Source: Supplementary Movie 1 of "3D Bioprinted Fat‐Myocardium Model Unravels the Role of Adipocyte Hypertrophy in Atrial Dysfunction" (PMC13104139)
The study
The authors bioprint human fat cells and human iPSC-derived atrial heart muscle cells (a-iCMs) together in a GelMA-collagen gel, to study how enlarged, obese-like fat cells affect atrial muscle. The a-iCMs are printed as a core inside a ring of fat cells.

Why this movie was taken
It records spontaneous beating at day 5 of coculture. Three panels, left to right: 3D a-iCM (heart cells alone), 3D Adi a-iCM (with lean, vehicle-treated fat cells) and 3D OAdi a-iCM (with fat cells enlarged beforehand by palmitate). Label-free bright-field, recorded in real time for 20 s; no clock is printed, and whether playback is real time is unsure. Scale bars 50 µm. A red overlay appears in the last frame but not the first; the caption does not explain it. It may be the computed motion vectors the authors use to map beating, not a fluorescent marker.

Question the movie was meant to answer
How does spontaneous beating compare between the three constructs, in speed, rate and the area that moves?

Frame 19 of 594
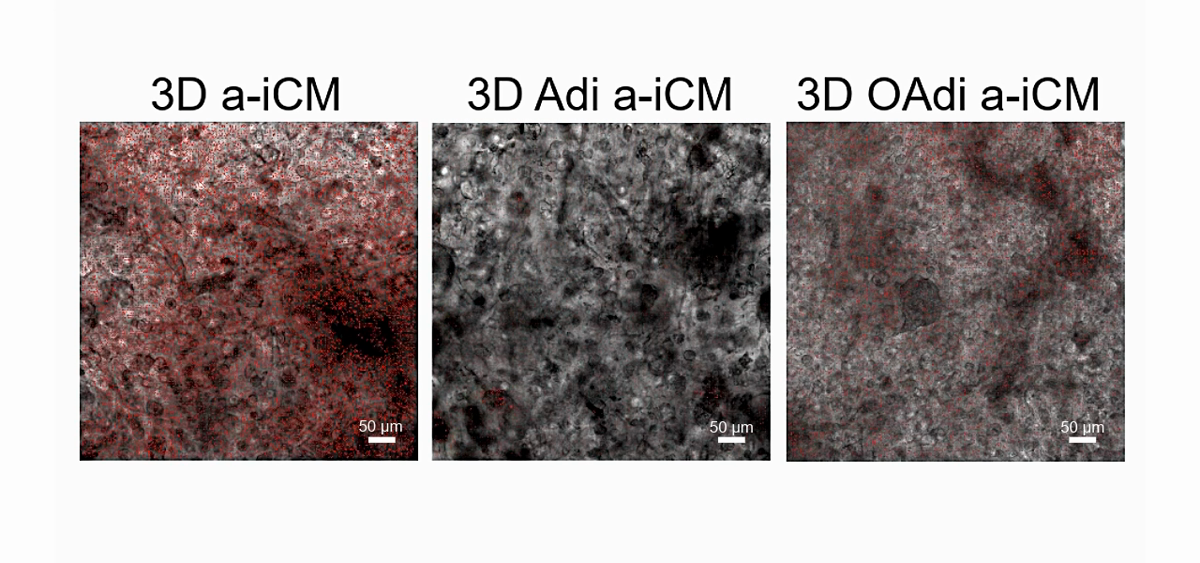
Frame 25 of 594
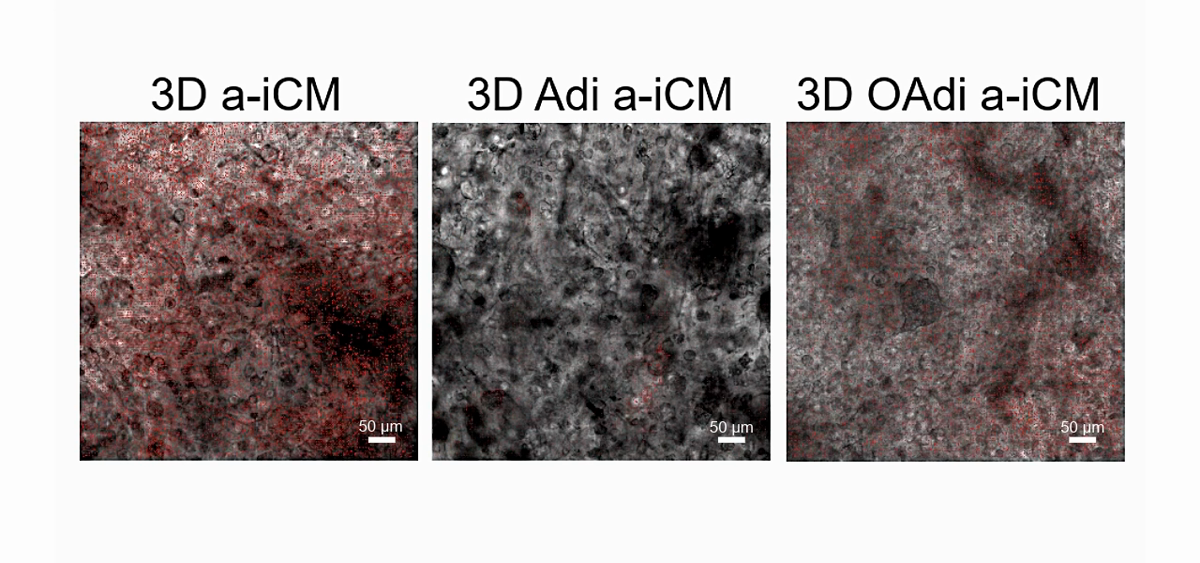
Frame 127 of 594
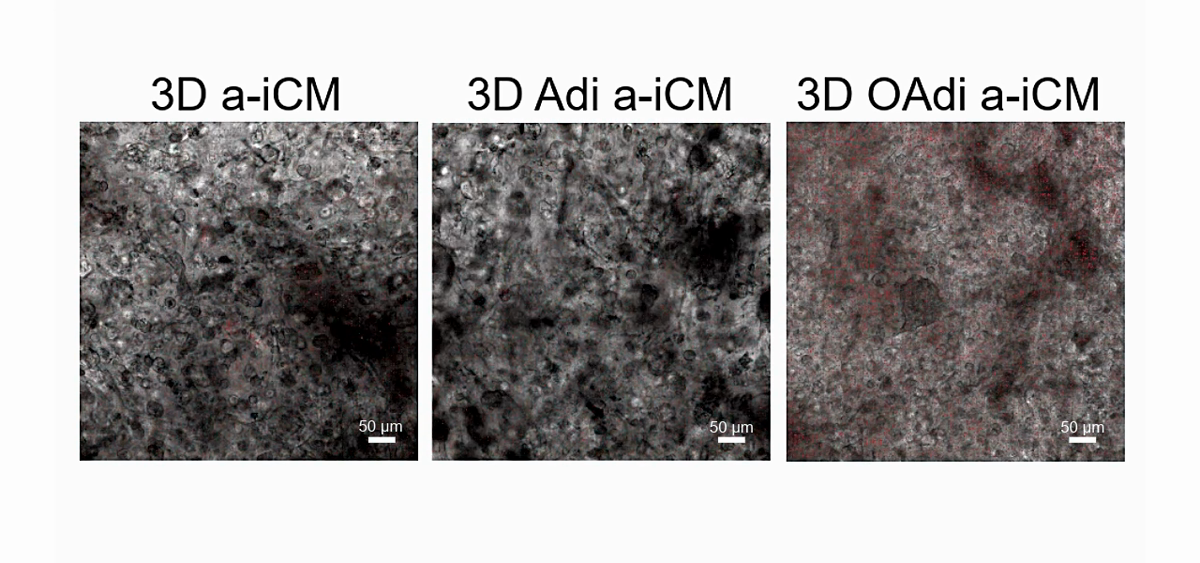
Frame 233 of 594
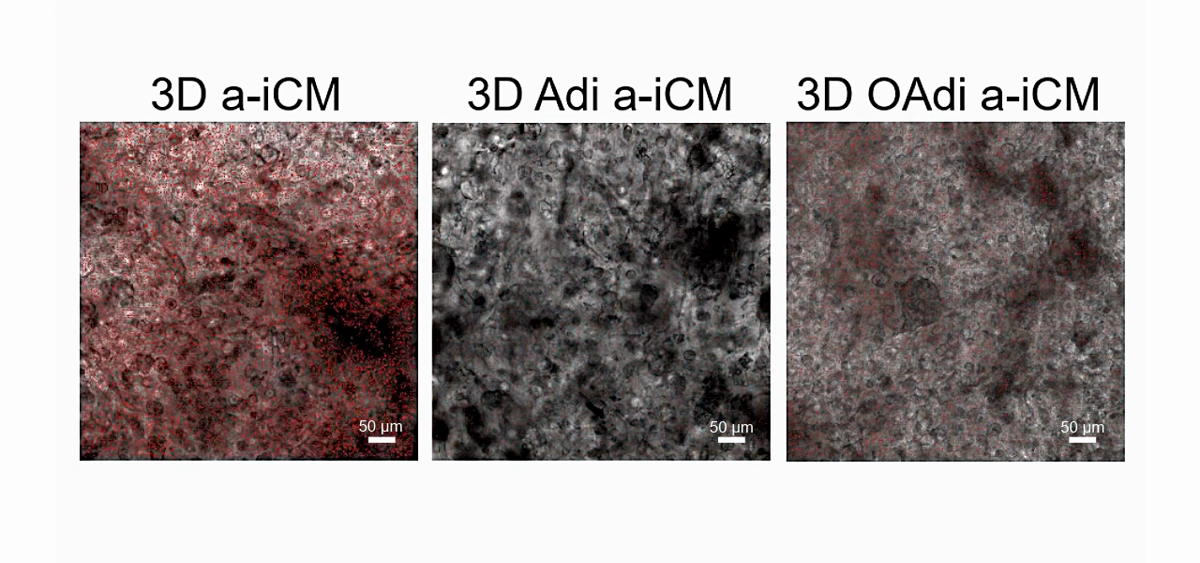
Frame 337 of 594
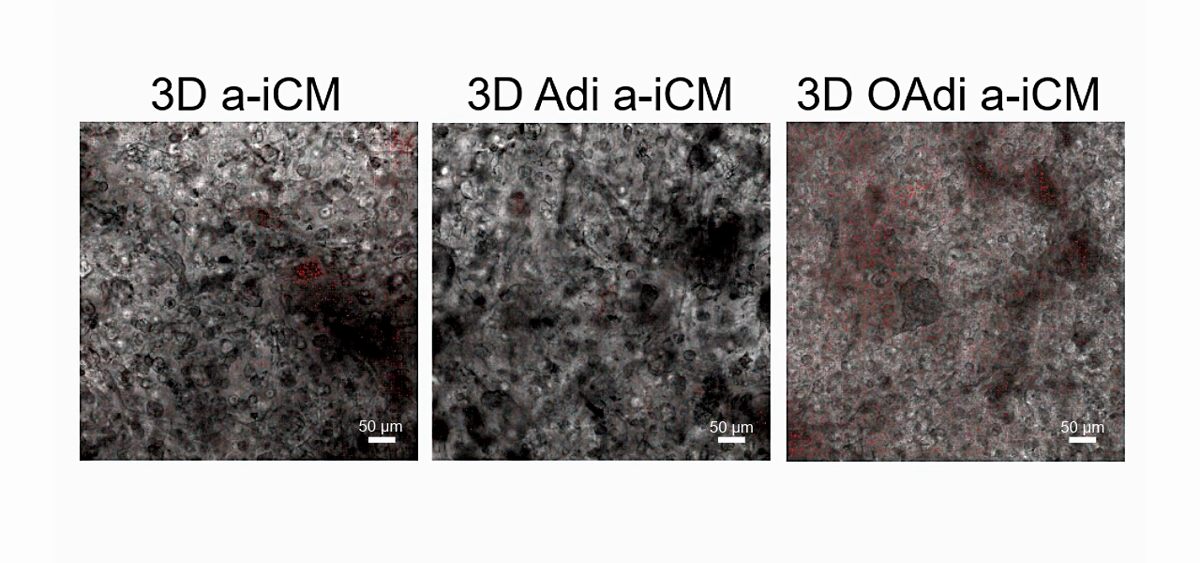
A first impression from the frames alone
Several small sites in the lean-fat muscle move during field-wide rest, at times not locked to the main beat. Seen: the upper-left body is marked while the field rests at frames 17, 19, 25, 102, 337 and 491. The lower strip is marked at 25, 153, 440 and 474, with its bottom end at 525. The lower-left cluster is marked at 17, 19, 51, 153 and 288. The mid-left cell is faintly marked at about 102, 356, 390 and 576. The kymograph shows main beats about every 26 frames. Against that rhythm each site is marked in some rest periods and unmarked at similar phases in others: the upper-left body is marked at 337 but not at 127 or 233. Different sites are active in different cycles. Inference: these are several cell groups pacing themselves and failing to be captured by a muscle that otherwise beats as one, rather than one late-relaxing cluster. That would mean hidden local uncoupling in the construct that looks best coordinated. Known: unentrained foci can be a substrate for atrial ectopy, but the movie shows movement, not excitation.

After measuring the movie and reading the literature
Small muscle spots keep their own slower beat
Inside printed human heart muscle that seems to beat as one sheet, 4 of 7 small spots measured next to lean fat moved on a slower rhythm than the sheet, and similar spots appeared in the fat-free control.

What cannot be tested comes first: there is no calcium, voltage or junction image at these sites and no overlay-free copy of the movie. The results concern movement; cause is inferred.

A printed sheet of atrial muscle can look coordinated because its beat drags everything in view. In the rest between beats, only cells contracting on their own should move.

In the lean-fat panel, red motion marks appear during rest at fixed spots, with silent control points. Brightfield there changes about four to seven times more when a site is marked, while the whole field barely differs. Some red may leak into that check, and displacements are under one pixel.

I measured seven places. Four of seven repeat more slowly than the field, whose period is 8.73 samples: lower-left cluster 11.0, mid-left cell 12.1, upper strip 10.6, upper-left body 26.3. Shuffling rest windows does not reproduce these rhythms, and phase in the main beat explains only 1-3% of their activity. Two of seven, the strip bottom and lower-left corner, follow the field; the strip bottom moves just before it. One of seven has no significant rhythm (p=0.06).

Of the four, three drift against the field. Mid-left and strip rest on 5-7 active windows, and mid-left events partly cluster at the field period. The upper-left body is seen on every third beat, with a fitted period of exactly three field periods: 1:3 or 2:3 locking through weak coupling, or chance. It is slower than the field but not shown to be free of it.

The wider claim is weaker. In the heart-cells-alone panel five of seven places also have slower periods, 7.9-9.6 against 6.4, one of them close to 3:2. So such sites are not a defect of the lean-fat construct. The OAdi panel is too noisy, and in Movie S3 eight of eight active regions beat together. None of three other movies repeats it, and none shows a lean-fat 3D construct.

The likely cause is heart cells lying in the gel without working junctions to the sheet. That is ordinary for young cultures: optical flow of iPSC-cardiomyocytes reports unsynchronised centres with distinct frequencies that later merge, and isolated cardiomyocytes have widely spread intervals. What remains new is the setting: slower small sites within a printed field that already moves as one.

In the passages and Figures 4, 5, 7 and S10, the source paper reports high confluency for lean-fat constructs and irregularity in OAdi, and neither reports nor plots local off-beat sites. Moving area does not measure electrical unity; local period maps would help.

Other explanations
(1) Late relaxation or early contraction locked to the beat. For: true for 2 of 7 lean places (period 8.70, locked R2 0.44-0.59); mid-left events partly cluster at T. Against: locked R2 0.01-0.03 at the other four. Likelihood for the three drifting sites: 0.05. 
(2) Block-matching errors at edges, or compression. For: faint scattered red at rest; site motion is sub-pixel; red may leak into my brightfield check. Against: stable periods, silent control points, brightfield change 3.7-6.7-fold higher in marked pairs. Likelihood 0.05. 
(3) Sampling vernier: 3T = 26.19 samples is near an integer and could mimic a 26-sample rhythm. For: several control-panel tiles at 19.13-19.23 = 3T may be this. Against for the upper-left body: it moves through most rest samples in every third cycle and is silent in the other two. Likelihood for that site 0.05. 
(4) Drifting debris. Against: fixed place and strict periodicity. Likelihood 0.01. 
(5) Partial coupling with integer locking (1:3 or 2:3) at the upper-left body. For: event fit 26.19 = 3.00 T. Against: one site, eight visible windows, a near-integer ratio can be chance; main-beat displacement by beat number gave no decisive sign of a hidden beat. Likelihood for that site 0.4.

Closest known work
Nearest: PMC5583397 (opened), optical flow of iPSC-cardiomyocyte cultures. It states that early beating centres are typically not synchronised within one field, beat at distinct and changing frequencies, and become synchronous within days; at day 7 one area beats faster than its neighbours. Same: several local rhythms in one label-free field. Differs, and all that is left as new: small sites slower than a field that already moves as one, in a bioprinted 3D gel with or without fat, and one site recurring every third beat. 
PMC8178324 (opened): isolated mouse and hES cardiomyocytes have widely spread intervals; attached clusters synchronise and recover their rhythms when separated. Same: unconnected cells keep their own rate. Differs: not embedded in a beating sheet. 
PMC6895104 (abstract opening only): image-correlation measures of homogeneity and synchronicity. 
PMC12900431 (abstract opening only): phase resetting and entrainment zones in hiPSC-CM models; relevant to possible 1:3 locking.

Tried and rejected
Template tracking of each site through the whole beat: overlay and passive drag swamp it, hidden site beats not revealed. Brightfield ratio normalised by median: undefined because the encoded background is often frozen; raw differences used instead. OAdi tile scan: high red floor; significant tiles mostly at the field rhythm (12.1) or near its double (24.5), no independent site claimed. 3T tiles in the control panel as 3:1 sites: rejected as possible sampling vernier. Small spot beside the upper-left body: not significant, not claimed. Periods near 2.2 samples: treated as aliases or harmonics. S2/S4 calcium: too crude to exclude small foci.

